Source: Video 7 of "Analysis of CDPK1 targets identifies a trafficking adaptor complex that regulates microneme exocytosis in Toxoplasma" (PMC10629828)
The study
Micronemes are secretory organelles of the parasite, released in response to calcium. The authors look for proteins acting with CDPK1 and test what they do. One is HOOK, whose relatives in other eukaryotes link cargo to dynein on microtubules.

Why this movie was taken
It is a control in a live assay of microneme position. Intracellular parasites, grouped in a vacuole inside human fibroblasts, carry the microneme protein CLAMP fused to mNeonGreen; the colour scale appears to show its intensity (dark purple low, yellow-white high). HOOK carries an N-terminal HA-mAID tag, so auxin can deplete it; here parasites received vehicle instead of auxin. They were then given DMSO, the solvent control for zaprinast, which raises parasite calcium. In this assay the compound is added at 30 s or 1 min; which applies here is not stated. Single panel; printed clock 0 to 144 s; scale bar 5 µm.

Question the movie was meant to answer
How is the CLAMP-mNeonGreen signal distributed along the parasites, and does it change over time without zaprinast or auxin?

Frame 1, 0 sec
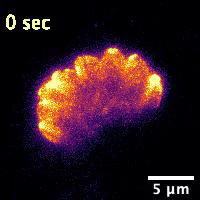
A clutch of Toxoplasma tachyzoites sits inside one vacuole in a fibroblast, holding its micronemes ready before any stimulus. The parasites are packed side by side in a fan, their tapered ends forming the scalloped outer edge. In such rosettes, sister parasites usually point their apical ends outward and stay joined basally through a residual body, so I read the outer tips as apical, though no apical marker is shown.

CLAMP-mNeonGreen reports where the micronemes are: signal is strongest in caps and short streaks at or just behind several tips, continues as grainy label through the outer part of the bodies, and fades toward the centre of the fan. There a single faint spot lies near the basal convergence. That fits a store biased to the apical half, with only a fraction at the very tip. Tips differ in brightness, probably partly because they lie at different depths or overlap.

From other work, rising calcium activates CDPK1 and micronemes fuse at the apex. Toxoplasma HOOK sits at the apical tip, and parasites lacking it fail to arrange their micronemes in a regular collar there (PMC10294612); dynein-based carriage along microtubules is a plausible mechanism. Here HOOK should still be present, since no auxin was given, and DMSO should not raise calcium. The movie therefore tests whether this resting distribution holds without a trigger, the baseline for judging any zaprinast-induced apical shift.

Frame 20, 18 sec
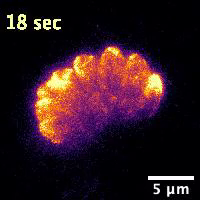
The micronemes keep their apical-half bias, and since the compound goes in at 30 s or later, this interval is unstimulated baseline. All the outer tips stay in place, and CLAMP still fades toward the centre of the fan, so there is no coordinated shift into the tips.

Within that stable pattern the label is rearranged locally over seconds. In the brightest cluster a compact patch gains a second arm and becomes V-shaped; the neighbouring parasite's short streak becomes a curved band along its side; and the parasite at the opposite end of the fan keeps its bright cap while signal behind it dims.

Some of this may be micronemes moving within the parasites. However, the clefts between parasites also sharpen and faint spots appear in the interior, so slight rolling of the parasites or a focus change probably explains much of it. Either way, changes this large at single tips occur without a trigger, and a zaprinast response would have to exceed them.

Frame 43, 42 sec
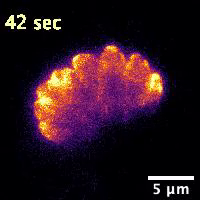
The parasites still hold their micronemes in the apical half, with no shift into the tips. If DMSO went in at 30 s, about 12 s of solvent has produced no relocation; if it is added at 1 min, this is still baseline.

Local rearrangement continues in both directions. The V-shaped patch fills into a broader block, the neighbour's side band lasts to about 36 s and then shortens to a spot at its shoulder, and the central parasite's cap shrinks slightly. The far-end parasite's cap resolves into two streaks. The interior spots that appeared at 18 s were gone within seconds, so they were not a lasting pool. The spot near the basal convergence is different: it was there at 0 s and remains faintly at the same place.

Several bodies now show CLAMP along their edges around a dimmer core. That would suit micronemes lying near the cortical microtubules, as known from other work, though microtubules are not labelled here.

Label brightness had fallen only about 5% by 36 s and drops a further 7% by 42 s. A step this abrupt suits a focus change on top of bleaching better than secretion, since no tip selectively empties and the parasites stay put.

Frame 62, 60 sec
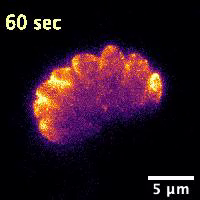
The parasites keep their micronemes in the apical half, and still nothing moves them together into the tips. If DMSO went in at 30 s, they have now had about 30 s of solvent without a response; if it goes in at 1 min, the baseline ends here.

Single parasites change in different directions. In the brightest cluster, CLAMP thins from a block to a bar across the body, behind a dimmer front with a faint rim. The neighbour's shoulder spot spreads back along its side and, by 60 s, forward around its front edge. The central parasite's cap fades, while the far-end parasite's two streaks merge into one patch. Such opposed changes suit local microneme movement or slight tilting, not a shared calcium signal. The blurring of the radial streaks inside the fan favours some tilt or focus drift.

The spot near the basal convergence, present since 0 s, stands out more clearly at 48 and 60 s as its surroundings dim, and dips at 54 s. Its fixed place makes a lasting basal deposit likely. The residual body can store micronemes (PMC6744512), so it may be a residual-body pool or a few basal micronemes, but no marker distinguishes them.

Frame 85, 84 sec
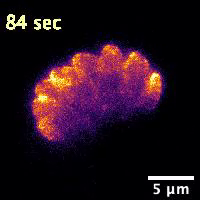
By now DMSO has been present for at least 24 s whichever addition time applies, and the parasites still keep their micronemes in the apical half without a shared move into the tips. Solvent alone therefore does not visibly trigger relocation so far.

Individual parasites again differ. In the brightest cluster, the CLAMP bar tilts by 72 s and hooks toward the outer edge, while the patch in the parasite beside it becomes more compact. The parasite next to the far-end one gains label at its tip from 78 s, but the neighbour that had label around its front edge at 60 s loses most of it. One tip filling as another empties argues against a common calcium rise.

The far-end parasite's merged patch reopens into two streaks by 78 s, then closes toward its front. The merging noted at 60 s was thus reversible, probably reflecting tilt, focus or small microneme movements rather than lasting clustering. The basal spot persists but is faint at 84 s.

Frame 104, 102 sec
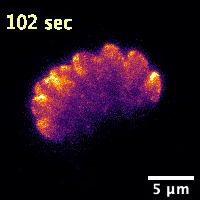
The parasites still hold their micronemes in the apical half after at least 42 s of DMSO, with no shared move into the tips, so the unstimulated arrangement persists.

The far-end parasite comes closest to an apical shift. Its CLAMP patch splits into two unequal streaks by 90 s, then gathers into a bright cap by 96 s, with dimmer label trailing along both sides at 102 s. The parasite beside it does the opposite: its tip streak has softened but is still present at 90 s, is lost by 96 s just as the far-end cap forms, and partly returns at the tip and shoulder by 102 s. A calcium rise across the vacuole should not push neighbours in opposite directions, and the far-end parasite has changed reversibly before, so tilt, focus or local microneme movement remains likelier.

In the brightest cluster, the hooked bar sharpens, then loosens into a chevron. The parasite next to it opens its compact patch into a small loop at 90 s, then closes it into a streak reaching its edge. Label redistributes without any tip clearly emptying for good, which gives no sign of secretion.

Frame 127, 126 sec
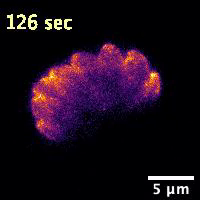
The parasites still hold their micronemes in the apical half after at least 66 s of DMSO, so neither the solvent nor elapsed time has driven a shared move into the tips.

The main trend is a faster loss of CLAMP signal across the vacuole: about 22% between 108 and 126 s, against about 10% in the 18 s before 102 s. The brightest cluster's chevron shrinks to a smaller, dimmer patch and the central parasite's cap fades, but the bodies dim by a similar share and the basal region by more. Secretion should deplete the apical store first, so this is not its pattern. Bleaching probably contributes, but steady bleaching alone would not speed up like this, so a focus change is likely too. No parasite leaves its place, as might follow if egress had begun.

Local changes remain reversible. The far-end parasite's cap opens toward streaks at 108 s, gathers into a spot by 114 s, then trails label along its sides again. This weakens any reading of its bright cap at 96 s as the start of a lasting apical shift. Its neighbour's label runs along the front edge at 120 s but is a shoulder patch by 126 s.

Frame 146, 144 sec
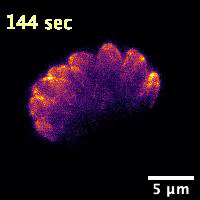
The parasites end the recording with their micronemes still in the apical half, after at least 84 s of DMSO, and no shared move into the tips has occurred. This is the behaviour expected if calcium stays low, although calcium itself was not measured.

The loss of CLAMP signal stops: overall brightness at 144 s is within about 2% of that at 126 s. The central parasite's cap recovers only slightly, by less than a tenth, and remains little more than half as bright as at the start, so it has not refilled. It looks more distinct mainly because its body stays dim. A fall that races and then halts points to focus as well as bleaching, and is not evidence for secretion or resupply.

Elsewhere CLAMP keeps rearranging without a common direction. In the brightest cluster, a compact patch spreads into a bar across the body with label along the outer edge. The far-end parasite's spot lengthens, then becomes an arch around its front with a thin line trailing along its side, as peripheral micronemes might appear. The parasite beside it shows a bright spot on its edge facing that neighbour at 132 s and again at 144 s. All parasites stay in the fan, so the movie shows a polarized but locally variable store, with no sign of egress.

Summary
Toxoplasma tachyzoites keep micronemes ready for calcium-triggered release. From other work, calcium activates CDPK1 and micronemes fuse at the apex; HOOK sits at the apical tip and helps arrange micronemes in a collar there (PMC10294612), plausibly through dynein. Here HOOK should be present and calcium low, though neither was measured.

At 0 s CLAMP-mNeonGreen is strongest at or just behind the outer, presumably apical, tips and fades toward the basal centre of the rosette. This bias persists at 42, 84, 102 and 144 s, including at least 84 s of DMSO, without a shared shift into the tips. Individual parasites rearrange their label in different directions: the far-end parasite goes from cap to two streaks (42 s), compact patch (84 s), cap (96 to 102 s) and arch (144 s). Tilt, focus and local microneme movement could all contribute.

Displayed signal falls unevenly, by about 12% at 42 s and 51% at 126 s, then stays level to 144 s. Tips and bodies lose about as much as each other (42 and 45%), the base more (59%). Vacuoles in the other DMSO controls also fade, so bleaching is likely, but the steps and final plateau suggest focus changes too. No parasite leaves, and no tip shows the selective, lasting loss expected of secretion. By contrast, in the companion vacuole of the same line given vehicle and then zaprinast, parasites were leaving by 84 s on its clock.

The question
CLAMP is concentrated in the apical half of the parasites, in caps, streaks and edge label, and is sparse toward their bases (0 s). Without zaprinast or auxin it changes locally and loses brightness, but does not relocate collectively to the tips (compare 0, 42, 84, 102 and 144 s).

The movie answers clearly for a coordinated shift, and only partly for subtler change. The tip-to-body ratio changes little (about 1.3 to 1.4), while tips stand out more from the base as it fades. The other DMSO controls also look more concentrated as they dim, so this need not be transport, but the brightest tips are saturated early and a small apical enrichment cannot be excluded. One vacuole, an unstated addition time and the lack of an apical marker limit the answer. It cannot show what HOOK does; in parasites lacking HOOK, micronemes looked normally placed by light microscopy and the disorganised collar was seen only by electron microscopy (PMC10294612).

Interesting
1. Label in single parasites changes shape between images 6 s apart, as in the far-end parasite from 90 to 102 s. Resting micronemes may be mobile: vesicles carrying the microneme protein MIC2 move on F-actin within vacuoles (PMC6744512). Tilt could mimic this. Confidence is low. Fast volumetric imaging with apical, actin and microtubule markers, with and without auxin, would separate these and test whether HOOK is needed.

2. Sister parasites differ in amount and arrangement of CLAMP, and neighbours change in opposite directions (78 to 102 s). They may regulate their stores independently despite a probable basal connection. The difference is clear, its cause uncertain, since depth contributes. Measure whole-cell CLAMP in three dimensions alongside a calcium reporter.

3. A faint spot stays at one place near the basal convergence from 0 s to about 126 s, varying in brightness, and is lost by 144 s. A spot also persists at the centre of a DMSO control vacuole without the HOOK tag, so it is probably not caused by the tag. The residual body is known to store micronemes (PMC6744512), which makes a pool there plausible; out-of-focus label is also possible. Its persistence is well supported, its identity is not. Co-image a second microneme protein and a residual-body marker, or use electron microscopy.

